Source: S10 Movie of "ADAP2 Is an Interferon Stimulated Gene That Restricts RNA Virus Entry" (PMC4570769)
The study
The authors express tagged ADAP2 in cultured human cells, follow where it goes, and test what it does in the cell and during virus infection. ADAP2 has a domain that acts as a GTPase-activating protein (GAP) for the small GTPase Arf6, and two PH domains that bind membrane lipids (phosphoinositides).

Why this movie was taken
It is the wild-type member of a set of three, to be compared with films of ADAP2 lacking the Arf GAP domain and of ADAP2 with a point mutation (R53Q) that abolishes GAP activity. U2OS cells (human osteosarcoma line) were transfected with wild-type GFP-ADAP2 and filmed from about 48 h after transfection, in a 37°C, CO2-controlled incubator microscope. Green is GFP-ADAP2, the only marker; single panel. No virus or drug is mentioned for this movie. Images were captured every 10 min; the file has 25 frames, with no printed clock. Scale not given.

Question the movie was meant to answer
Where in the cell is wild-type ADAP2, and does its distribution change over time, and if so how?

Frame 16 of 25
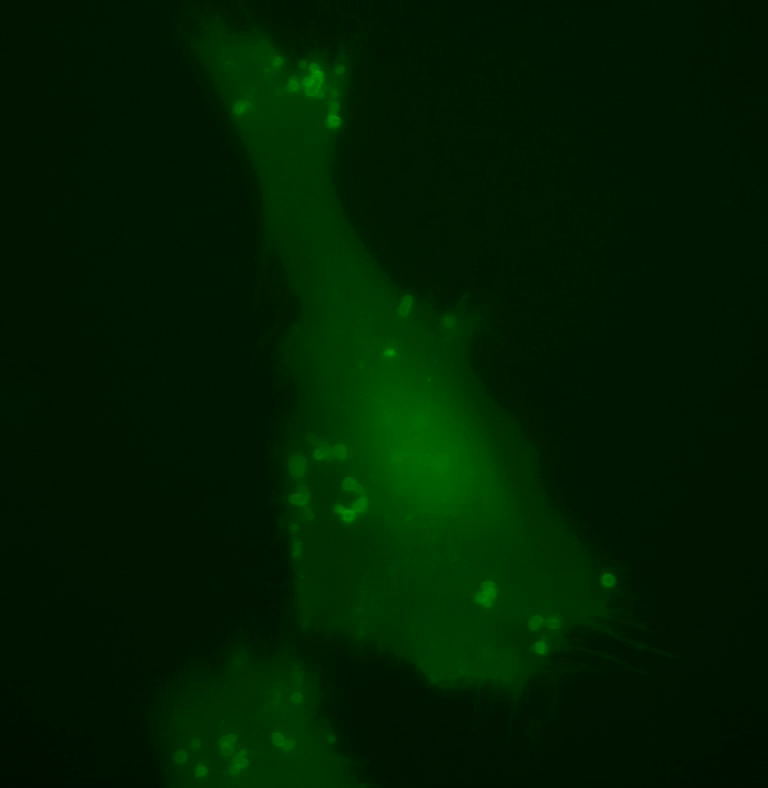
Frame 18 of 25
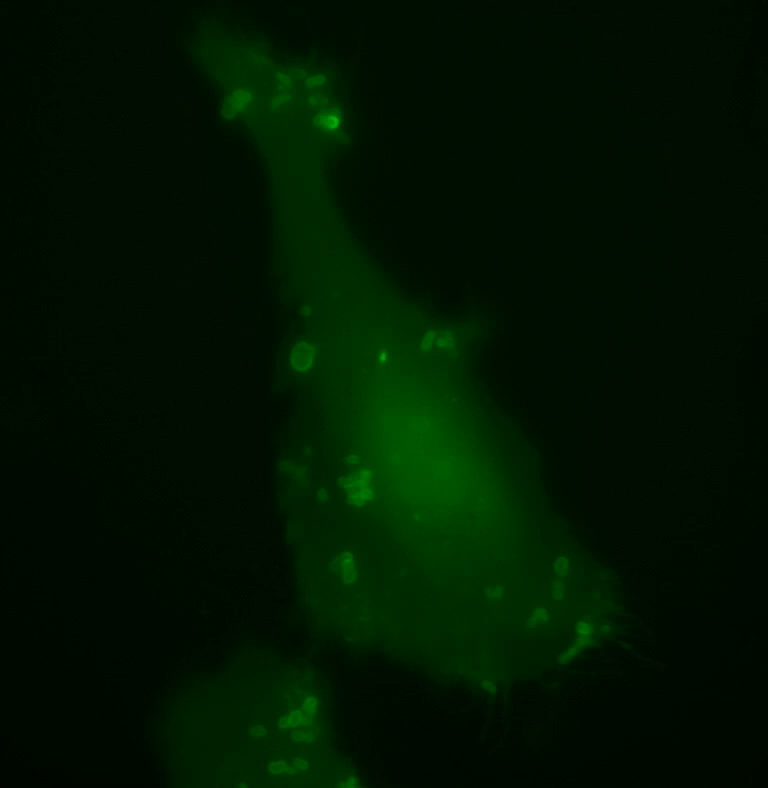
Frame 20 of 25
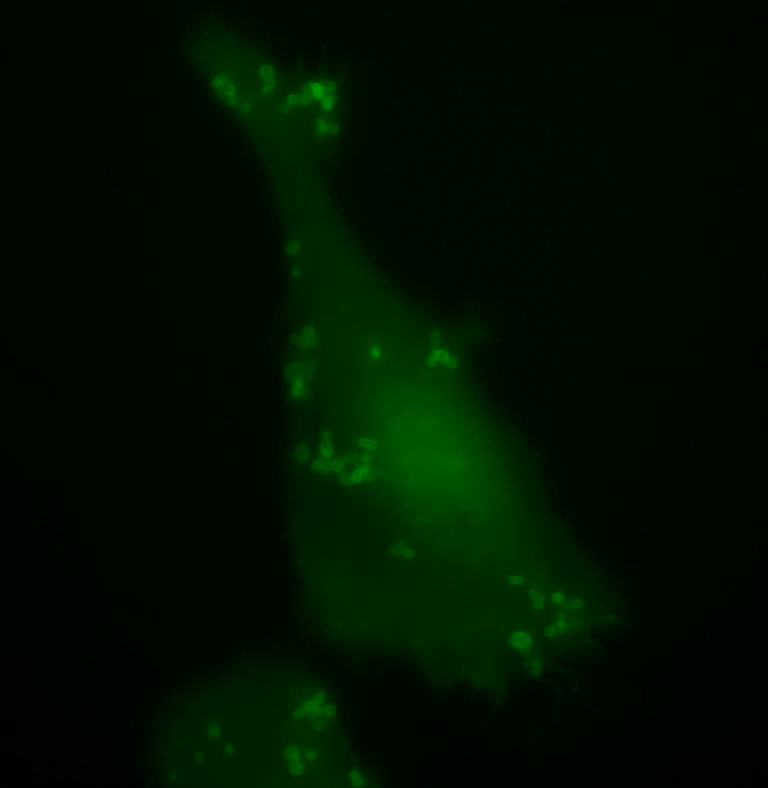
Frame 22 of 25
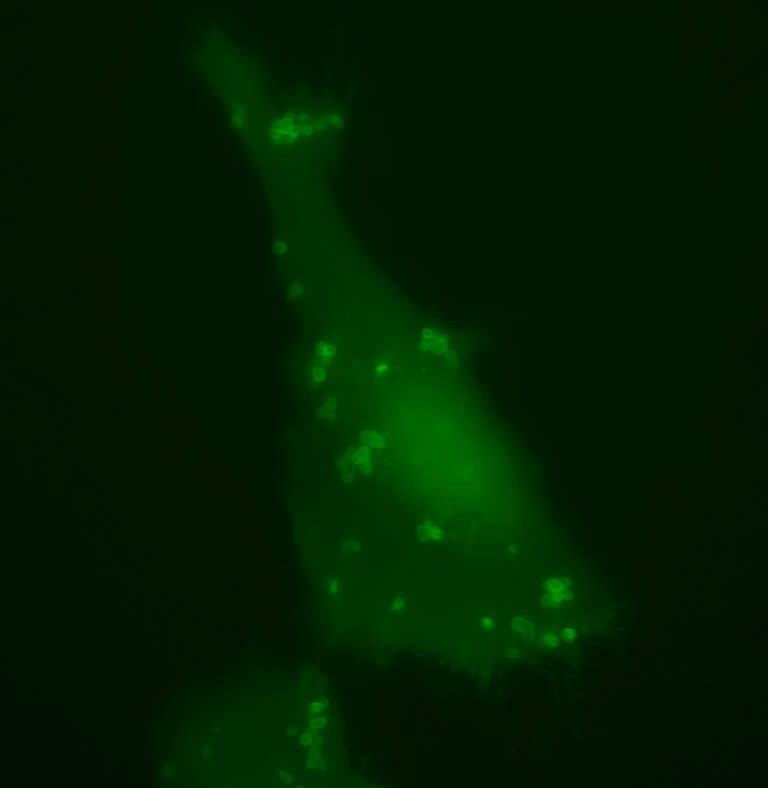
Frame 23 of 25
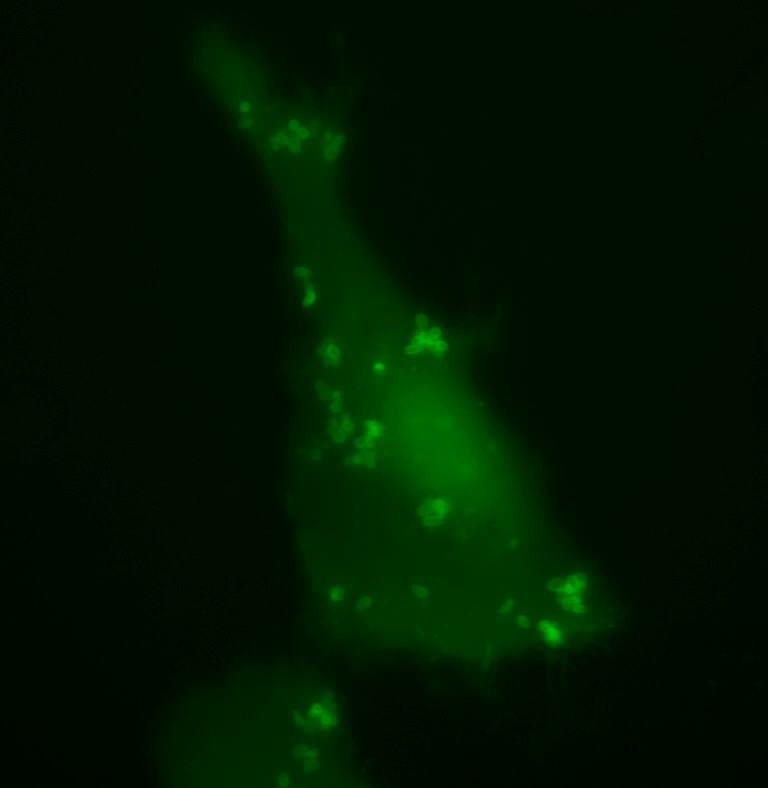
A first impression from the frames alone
ADAP2-coated vesicles pack into rosettes with distinct rims that can reopen. In frames 18-25 groups form at several separate sites with individual rims still visible, and some loosen within 10 min: the extension clump between frames 22 and 23, and the neighbour's clusters between frames 23 and 25. Macropinosomes are generally expected to fuse, recycle membrane or shrink, so lasting contact without obvious fusion suggests reversible adhesion or a maturation block. Whether GAP activity, PH-domain binding, microtubule binding or overexpression holds them together is unknown.

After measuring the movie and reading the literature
ADAP2-coated vesicles gather into loose, lasting rosettes
In cells making extra ADAP2, the vesicles it coats bunch up more than chance would give and keep visibly separate rims; one bunch in this film came apart while its labelled area held steady, but the paper already shows packed clusters of these vesicles.

Whether the vesicles adhere, share lumens or are blocked in maturation cannot be tested here: one marker, one plane, 10 min steps. What can be tested is whether they cluster and come apart.

They cluster. Ring-shaped ADAP2 vesicles gather at the nuclear side, far corner, concave site, extension and neighbour with rims visible between them. In 10 of 10 frames from 16 to 25 the share of vesicle area in large groups (30-69%) exceeds every draw of a null made from real isolated vesicles scattered nearby (mean 7-14%, 12 draws). This is not new at frame 16: 9 of 15 earlier frames also exceed their null, 6 do not. Vesicle-equivalents rise about 2.7-fold, while isolated vesicles stay about 15 px wide.

Opening holds for one of the two events named. The extension clump falls from 1760 to 972 to 821 px while total area stays at 2071, 1954 and 2094, at every threshold tried. The neighbour loses about two thirds of its signal and is cut by the frame, so it shows loss rather than opening. Two other falls in the extension did not pass checks. In S1 one group opens similarly, 1329 to 600 to 395 px with total area kept, at one threshold.

Clusters appear in 3 of 4 other wild-type films opened; the fourth was too coarse. R53Q makes too few vesicles to test what holds them together. In S9 the rosettes carry red LAMP1 signal, but ruffles do too at a somewhat lower ratio (0.58-0.70 against 0.83-0.95), so bleed-through is possible and the case against a maturation block rests mainly on the paper's own LAMP1 result.

The paper covers most of this. It reports large clusters of actin-coated vacuoles in 5-10% of overexpressing cells, with a section view in Fig 2C. S2 Fig shows cells filled with separate, packed vesicles when Arf6 is added. Fig 4B shows two rings touching and parting, with one large ring between that may be a fusion. Fig 6B is this film, without comment on clusters.

Crowding at shared sites after overproduction is the plainest account (about 0.65, inferred). Against it, clustering is already above chance when vesicles are few. A tether is possible; exocyst clusters macropinosomes in Shigella infection. What is added is a measured excess and one split in each of two cells. Two-colour dextran with fast 3D imaging, and expression titration, would decide.

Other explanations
1. Specific reversible adhesion, about 0.15. For: excess even at low number, one split in S10 and one in S1; touching walls share actin in Fig 2C. Against: no perturbation; shared convergence sites look the same.
2. Maturation block, about 0.1, may coexist. For: paper finds EEA1 and Rab7 absent. Against: paper finds LAMP1 present. My own LAMP1 test in S9 is weak: red/green slope 0.83-0.95 in rosettes and rings, but 0.58-0.70 in ruffles and edges, with correlation up to 0.83 there, so bleed-through may supply much of it.
3. Projection overlap alone, about 0.1. For: no depth data in S10. Against: null that allows overlap gives far less; Fig 2C section.
4. Fusion or multilobed lumens, about 0.1. For: in Fig 4B one large irregular ring at 30 min follows and precedes smaller or paired rings, compatible with fusion, and not excluded here. Against: inner walls visible; isolated size static.
5. Loss from view or focus: best account of the neighbour event, unlikely for the extension.

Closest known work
Nearest: PMC4570769, the source (opened): same clusters, fixed and live. Left as new: a measured excess over chance and the area-conserving splits.
PMC7485983 (opened): Shigella IpgD recruits exocyst via Rab8/Rab11 and clusters macropinosomes round the bacterial vacuole; same organelle, different trigger.
PMC3839925 (opened by keyword): Arf6 Q67L accumulates enlarged, actin-bearing vacuoles; same pathway, opposite Arf6 state.
PMC12347555 (opened by keyword): ADAP2 in cardiomyocytes; no vesicle text found.
PMC3527619 (search abstract only): ADAP2 binds beta-tubulin; possible scaffold.
PMC5093113 (search only): septins in endolysosomal traffic.

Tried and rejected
Point-detection null: no power inside clusters. Disc null: lacks blur and overstates the excess; replaced by a check. Neighbour opening: signal lost, rejected. Extension falls at 15-16 and 19-20: not clean, rejected. S9 LAMP1 ratio: my earlier clean contrast with ruffles does not hold; component ratios overlap (0.70-0.75 in a protrusion, 0.71 in a rosette) and slopes differ only about 1.2-1.6-fold. R53Q as adhesion control: 0-2 round blobs against 9-13 in wild type. S2 actin: too coarse. Searches on macropinosome contact and Arf6 vacuole clusters gave no direct match; weak evidence.

